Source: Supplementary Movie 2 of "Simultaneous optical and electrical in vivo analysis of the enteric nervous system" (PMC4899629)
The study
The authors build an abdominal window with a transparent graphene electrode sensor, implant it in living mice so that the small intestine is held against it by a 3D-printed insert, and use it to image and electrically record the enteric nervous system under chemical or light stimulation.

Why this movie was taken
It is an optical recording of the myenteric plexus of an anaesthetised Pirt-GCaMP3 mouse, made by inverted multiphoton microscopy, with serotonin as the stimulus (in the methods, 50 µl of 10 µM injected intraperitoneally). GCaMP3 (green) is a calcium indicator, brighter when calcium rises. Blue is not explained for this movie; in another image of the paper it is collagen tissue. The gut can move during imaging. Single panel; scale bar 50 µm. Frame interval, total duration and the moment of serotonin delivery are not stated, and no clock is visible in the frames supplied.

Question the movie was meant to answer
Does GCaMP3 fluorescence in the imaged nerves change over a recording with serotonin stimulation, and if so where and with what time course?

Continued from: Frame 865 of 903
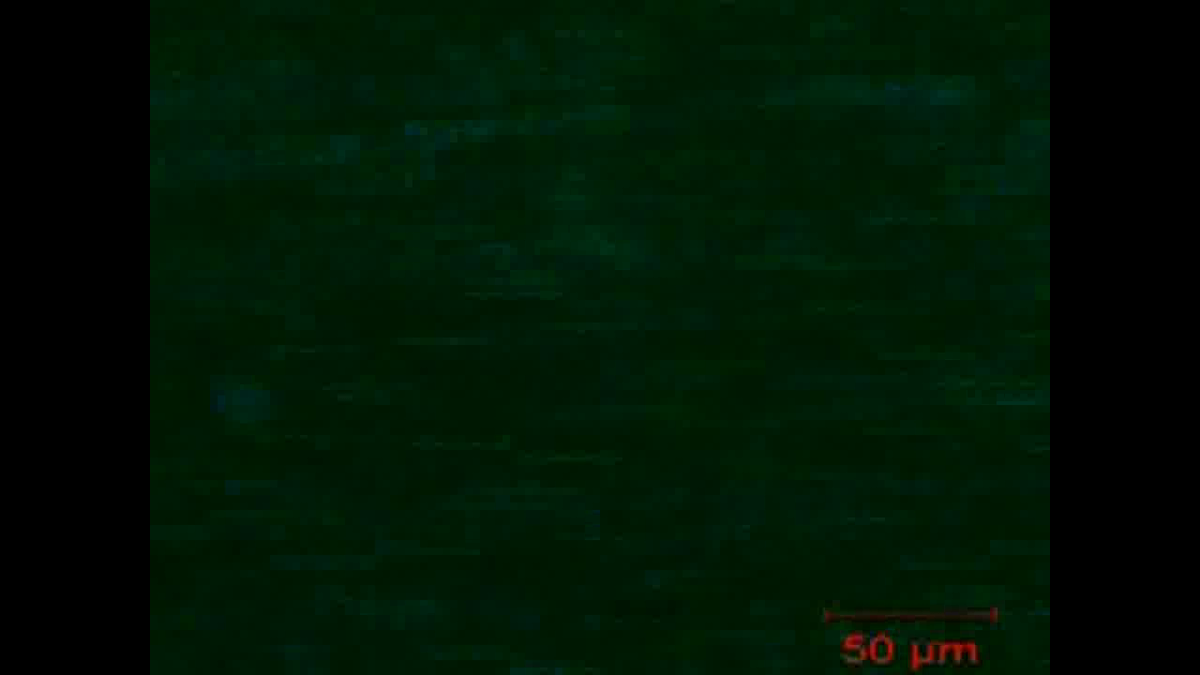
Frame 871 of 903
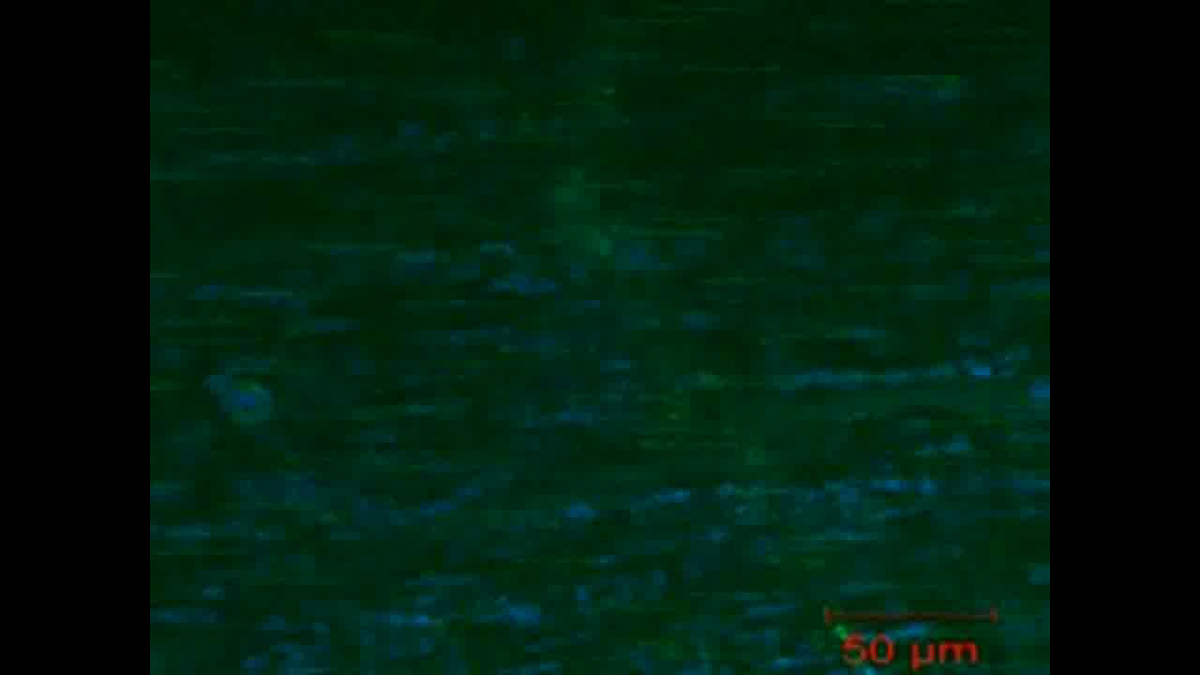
The gut wall has probably moved back in depth, returning the collagen-like layer to the imaged plane along with some of the myenteric plexus. The tissue holds still for about two frames while one scan is shown. Second-channel signal then fills roughly the lowest quarter of the field behind a straight front while the upper field stays dark, and streaks later cover most of it. The patches in that lower strip keep their places, so tissue returning partway through a line-by-line scan explains the front well.

The ganglion's two lobes, the granules near the junction and the rounded body recover in place together with the background, so calcium entry into neurons is not needed. A GCaMP3-channel spot near the lower edge also returns, so it is probably real tissue.

The sequence resembles that of frames 747 to 753 about 118 frames later. Two occurrences do not make a rhythm, and nothing similar happened at the same spacing before frame 735, so a sporadic contraction or deep breath is likelier than steady breathing. Neither would by itself show a serotonin response.

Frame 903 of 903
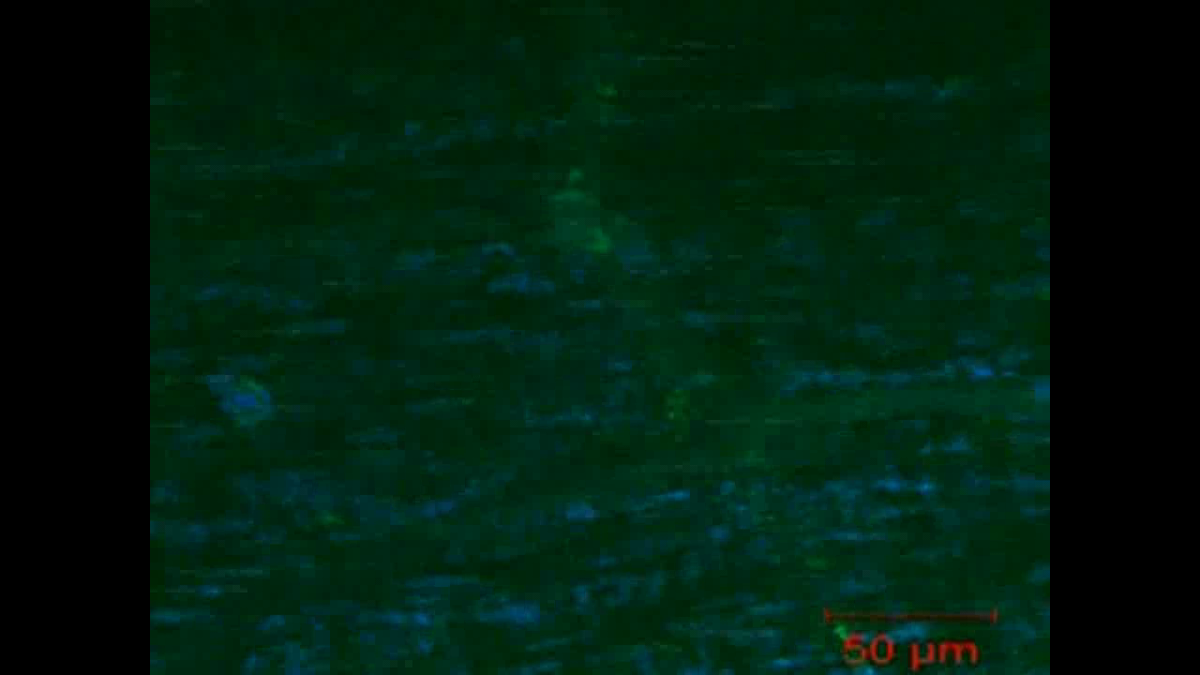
The myenteric plexus ends the recording dim and nearly steady, with no late calcium response. Early on, the ganglion's two lobes become slightly clearer, with a small spot at the top and the brightest point at the lower lobe's edge. They then hold, with no spike or wave. The rounded body briefly becomes brightest and crispest while the second-channel streaks weaken; it then dims a little as they return. These opposite changes favour a small depth movement over changing excitation.

The streaks beside the junction return in their old places and persist, as collagen would. Granules near the junction also stay put, as autofluorescent lipofuscin would.

Across the movie, the only candidate for a serotonin response is the mesh's rise, slow decline and fade. Most of it is better explained by depth: the strands seen at frame 41, the bundle, the ganglion and the rounded body came into view one after another, the mesh parts faded in nearly the order they had appeared, the bundle broadened as it dimmed, and the field returned close to its opening view. The tissue probably jumped at frame 41 and then slid back through the imaged plane. Some calcium change beneath this is not excluded, especially without a marked delivery time.

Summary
The myenteric plexus links neurons through nerve strands and coordinates gut muscle. When excitation opens calcium channels, calcium entering labelled neurons and axons brightens GCaMP3; serotonin is known to excite both. Frames 1–39 show a dim plexus with scattered puncta. At frame 41, partway through a scan, the rounded body fades and thin strands appear, probably because the gut wall jumps in depth. A thick nerve bundle emerges faintly from about frame 53; an arched strand and a probable small ganglion follow, forming one mesh by frame 103. The bundle peaks near frame 125 and the ganglion near 170; the mesh then declines slowly, fades through 445–673 and is dim by 733. The rounded body returns from about frame 387. Brief disturbances at 735–753 and 853–871 change both channels and the background, probably because the wall moves in depth during single scans. The plexus ends dim at frame 903, close to its opening view. Its landmarks hardly move sideways throughout.

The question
Partly. GCaMP3-channel fluorescence does change: it rises over frames 69–103 and falls slowly from about 125 to 673. The end of the bundle away from the junction leads, and the ganglion and the strand above it come last. No spike shared across the network or travelling wave follows. Depth explains most of this better than calcium. The parts fade in nearly the order they appeared, as a tilted plexus crossing the plane would. The bundle widens from about 5 to 8–9 µm as it dims. Different strands and the rounded body enter and leave view in turn. The second channel is not an independent test, because in the mesh it follows the GCaMP3 channel in a fixed ratio. Calcium changes beneath the focal change are not excluded. Serotonin delivery and frame interval are unmarked, so no latency or real duration can be measured, and with about three video frames per scan, events shorter than a scan could be missed.

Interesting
First, granule clusters near the junction and ganglion keep their places from frame 1 to 903 and barely follow the mesh's rise and fall. They are mainly in the GCaMP3 channel, whereas the mesh has signal in both. Myenteric neurons of unlabelled mouse gut, but not glia, hold bright autofluorescent granules (PMC9948619), so the clusters may mark neurons with little indicator (moderate confidence). Emission spectra and unlabelled littermates would test this.

Second, the jump at frame 41 is followed by a slow return to the opening view. This could be a muscle contraction that relaxes, possibly evoked by serotonin, or manual refocusing (low confidence). Recording muscle activity and focus position with serotonin and with vehicle would decide. Fast depth stacks with a calcium-insensitive label would separate motion from neuronal calcium.

Third, two similar two-sided movements occur about 118 frames apart (735–753 and 853–871). They are not reused footage, because the fine noise and the point of the jump within the scan differ. With no earlier event at that spacing, a sporadic deep breath or contraction is likelier than steady breathing (low to moderate confidence). During the first dark scans the rounded body, about 9–14 µm across, stays sharp and bright, so excitation is intact. It may be an autofluorescent cell such as a resident macrophage (low confidence); macrophage staining would identify it.

